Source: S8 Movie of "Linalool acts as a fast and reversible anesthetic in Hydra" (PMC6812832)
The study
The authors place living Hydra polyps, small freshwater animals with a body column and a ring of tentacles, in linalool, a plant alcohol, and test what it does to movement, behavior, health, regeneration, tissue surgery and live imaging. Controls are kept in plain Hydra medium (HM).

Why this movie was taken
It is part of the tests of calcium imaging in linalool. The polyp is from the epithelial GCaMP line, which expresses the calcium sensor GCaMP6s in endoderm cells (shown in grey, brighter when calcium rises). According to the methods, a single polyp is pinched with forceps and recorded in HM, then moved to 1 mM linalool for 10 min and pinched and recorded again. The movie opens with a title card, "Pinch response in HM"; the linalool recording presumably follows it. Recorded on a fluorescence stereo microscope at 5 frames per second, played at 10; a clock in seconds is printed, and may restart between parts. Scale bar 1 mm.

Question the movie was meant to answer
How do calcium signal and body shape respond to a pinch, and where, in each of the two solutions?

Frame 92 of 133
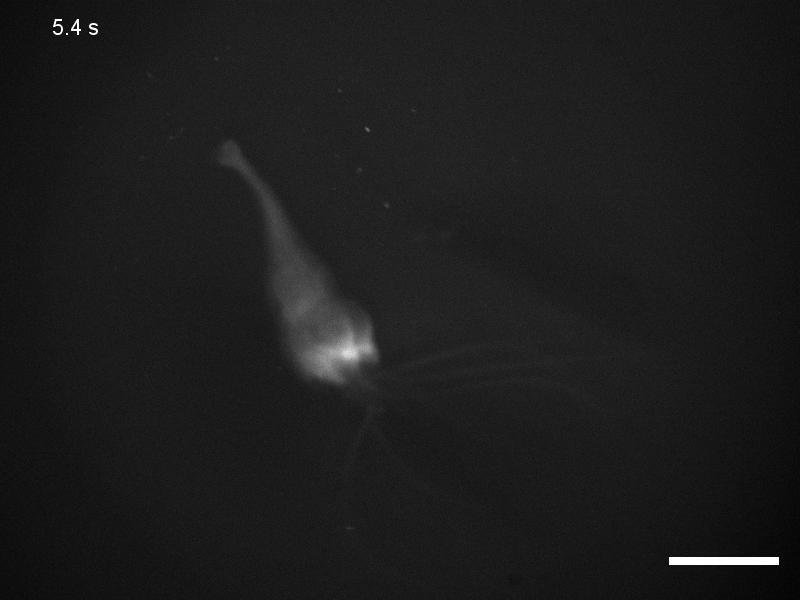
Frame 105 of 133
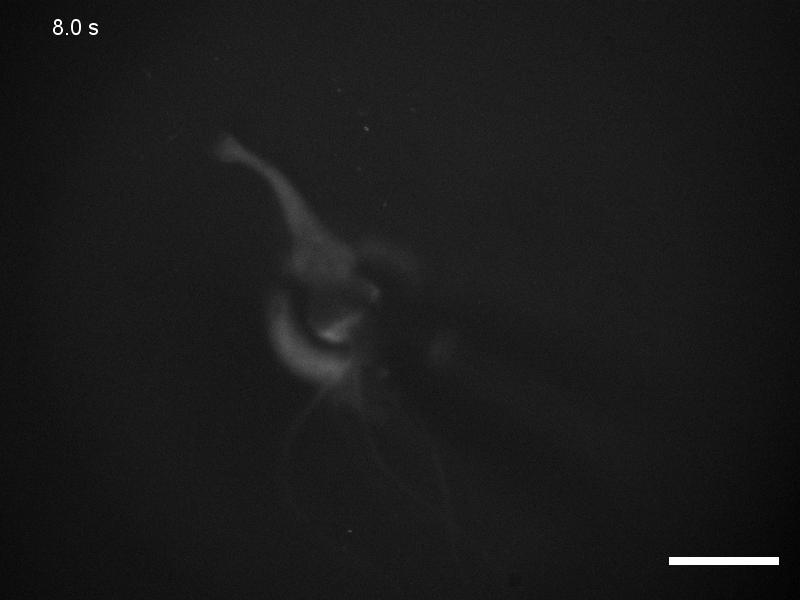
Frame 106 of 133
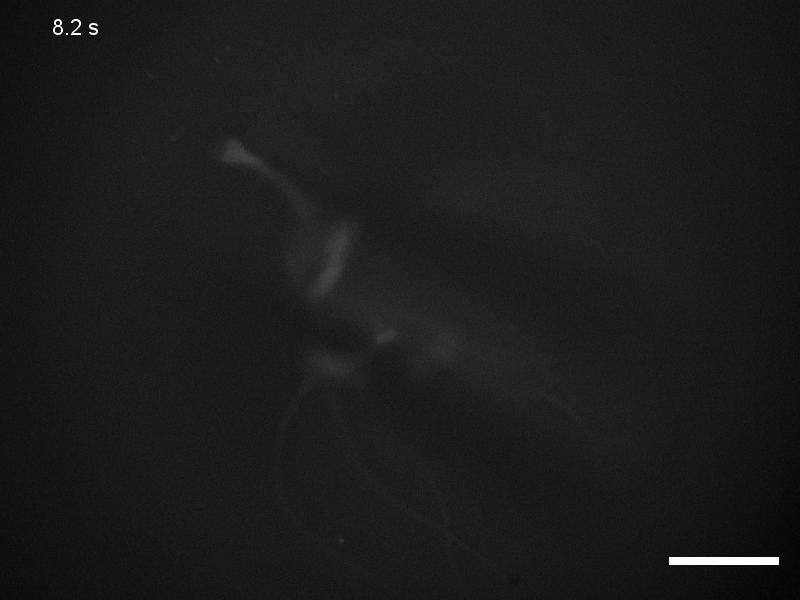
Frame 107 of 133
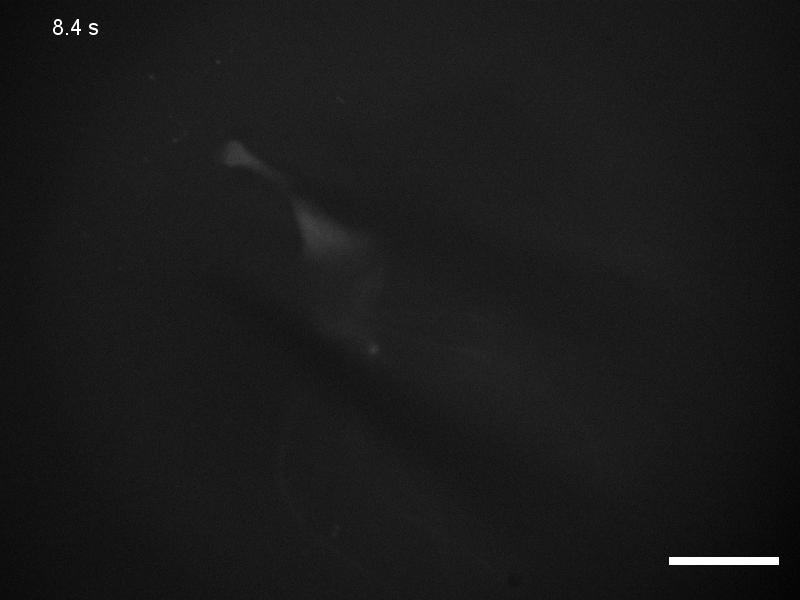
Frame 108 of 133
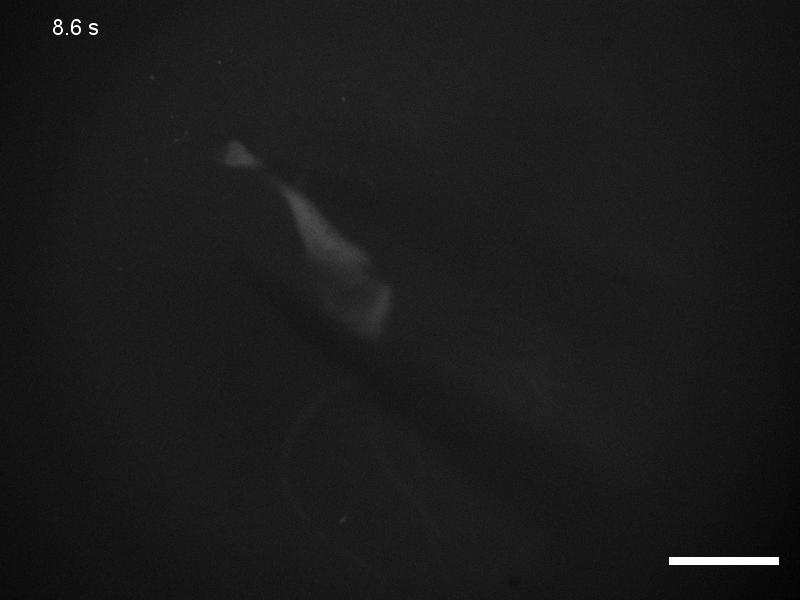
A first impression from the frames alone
A squeezed band in linalool keeps gaining calcium signal after release and lasts at least 8 s. Seen: the band appears at 5.4 s. With the forceps gone by about 5.8 s, it goes on brightening and widening to about 7.8 s. It is saturated at 10.2 s and still saturated at 13.6 s, while tissue a few tenths of a millimetre away stays near rest. In HM the signal is conducted and column-wide within about half a second, and begins to decline within a few seconds. Inference: continued build-up without the stimulus suggests sustained entry, store release or membrane leakage in the squeezed cells, not a conducted spike. Loss of the normal global response may have unmasked a slow local wound-type signal, or linalool may slow calcium clearance. Tissue bunching adds brightness, and the second handling probably boosted the band.

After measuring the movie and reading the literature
Pinched anesthetized Hydra keep gaining calcium after release
In one Hydra anesthetized with linalool, a band of tissue squeezed by forceps kept gaining calcium signal for two to three seconds after each of two releases, while most of the rest of the body stayed at rest.

Not tested, and not testable in this file: what supplies the calcium, and whether membranes tore. The kept claim is narrow: in 1 polyp, 1 squeezed band gained calcium signal in 2 of 2 windows without forceps.

A pinched Hydra normally shortens all over, as excitation runs through its coupled epithelia. In plain medium this polyp does so, and the endodermal calcium signal fills the column within about 0.8 s. In linalool only tissue near the forceps lights up. Pushing and folding in frames 76-87 gives no rise. A later squeeze gives a band at frame 92. From frame 93 to 104, integrated band signal rises 63% (after a one-frame dip) while the remaining column stays flat. Whole-polyp fluorescence rises at similar area, so bunching alone cannot explain it. This growth is brightening and circumferential lengthening; axial width hardly changes. Forceps then hide the band, so an unbroken 8 s lifetime was not seen. After the second handling the band is larger, clipped, and still growing through the last 3 s.

The second handling also left a peduncle band. It first shrinks, then from about 12.2 s gains signal on its head side while the foot-side edge stays nearly fixed. The edge moves at about 40-50 um/s at three low thresholds but about 15 um/s at a higher one. Glare should be two-sided, so local spread is likely, but this is a rising shoulder in 1 of 2 bands, and thickening or focus change is not excluded.

Parts of the first reader's interpretation weaken. Persistence is not special to linalool: the HM polyp is partly saturated 5 s after its pinch, and its decline is confounded by turning. Leakage is not required: in S6 an unpinched tentacle patch in linalool lengthens about 16 um/s in total and stays bright for tens of seconds. But that head was cut and given glutathione, and its per-edge rate lies within the diffusion estimate implied by touch work in Hydra, about 100 s for 0.5-1 mm. So S6 does not show an active wave.

Pinch contraction needs epithelial coupling, and membrane tears give slow calcium waves in cornea, largely from stores. My reading, about even odds, is a local endodermal response left when fast conduction fails; tearing is the main rival. The source paper reports local calcium at the pinch site. In what I read it does not describe growth after release; that, in one animal, is what is new. It is a new case of a known kind, and a lead.

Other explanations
1. Membrane micro-tears or crush with calcium entry in squeezed cells, with or without spread to neighbours (about 33%). For: seen at handled tissue, continued rise, and gentler contact and folding gave none (1 of 1). Against: weakly, the late one-sided peduncle rise from about 1.6 s after release, though a tear-triggered wave fits that too. Overlaps the best explanation; not excluded.
2. Linalool slows calcium clearance (about 5% as sole cause): could explain persistence, not a rise; HM is also partly saturated 5 s after its pinch.
3. Bunching, thickness, focus or glare as the main cause (about 7%). Total rises from about 490k at rest to 613k, 708k and 1,148k at similar area, against pure bunching. Local swelling and clipped-core glare inflate upper-band widths, and peduncle thickening or a focus change was not excluded.
4. A slow endodermal contraction program independent of injury (about 5%). S6 makes it possible; location at handled tissue argues against it.

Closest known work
Nearest opened: PMC6812832, the source: same movie; reports a calcium signal only at the pinch site. Left as new: continued growth after release (2 windows, 1 polyp) and the late one-sided peduncle rise (1 band).
PMC8324302 (opened, passages): mechanical stimulation of Hydra with endodermal GCaMP7b; fast, whole-endoderm signal; no anesthetic; pressure stimulus, not forceps.
PMC3882753 (opened, passages): forceps-pinch contraction needs epithelial gap junctions, heptanol abolishes it; no calcium imaging in passages read.
PMC7452734 (opened, passages): whole-body Hydra muscle calcium imaging; no pinch in passages read.
PMC11023258 (opened, passages): membrane tears in cornea cause calcium waves, mainly from stores, not needing gap junctions; example followed 0-14.9 s and a trace to 54 s; rubbing causes tears. Closest known kind; different animal, laser-made tears.
PMC3629559 (abstract opening only): Drosophila embryo wound calcium flash travelling via gap junctions.
PMC7895973 (abstract opening only): calcium signal peaks when a membrane hole closes.

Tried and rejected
Bunching as sole cause: rejected by the rising total at similar area. Gain drift: rejected, background 30-32 and far column 30-33 in unobstructed frames. Persistence as a linalool-HM difference: rejected. Axial widening of the first band: not supported. A sharp peduncle front with one speed: not supported, rate depends on threshold. S6 as a match in speed: not supported. The 'ped' section of a check tracked the scale bar and is discarded; a check replaces it. Foot-disc values in a check and head-to-band distances in a check used boxes or spots that moved and are not used. Direct forceps contact with the peduncle is inferred from shadow and timing, not resolved. S1/S2: no calcium channel.

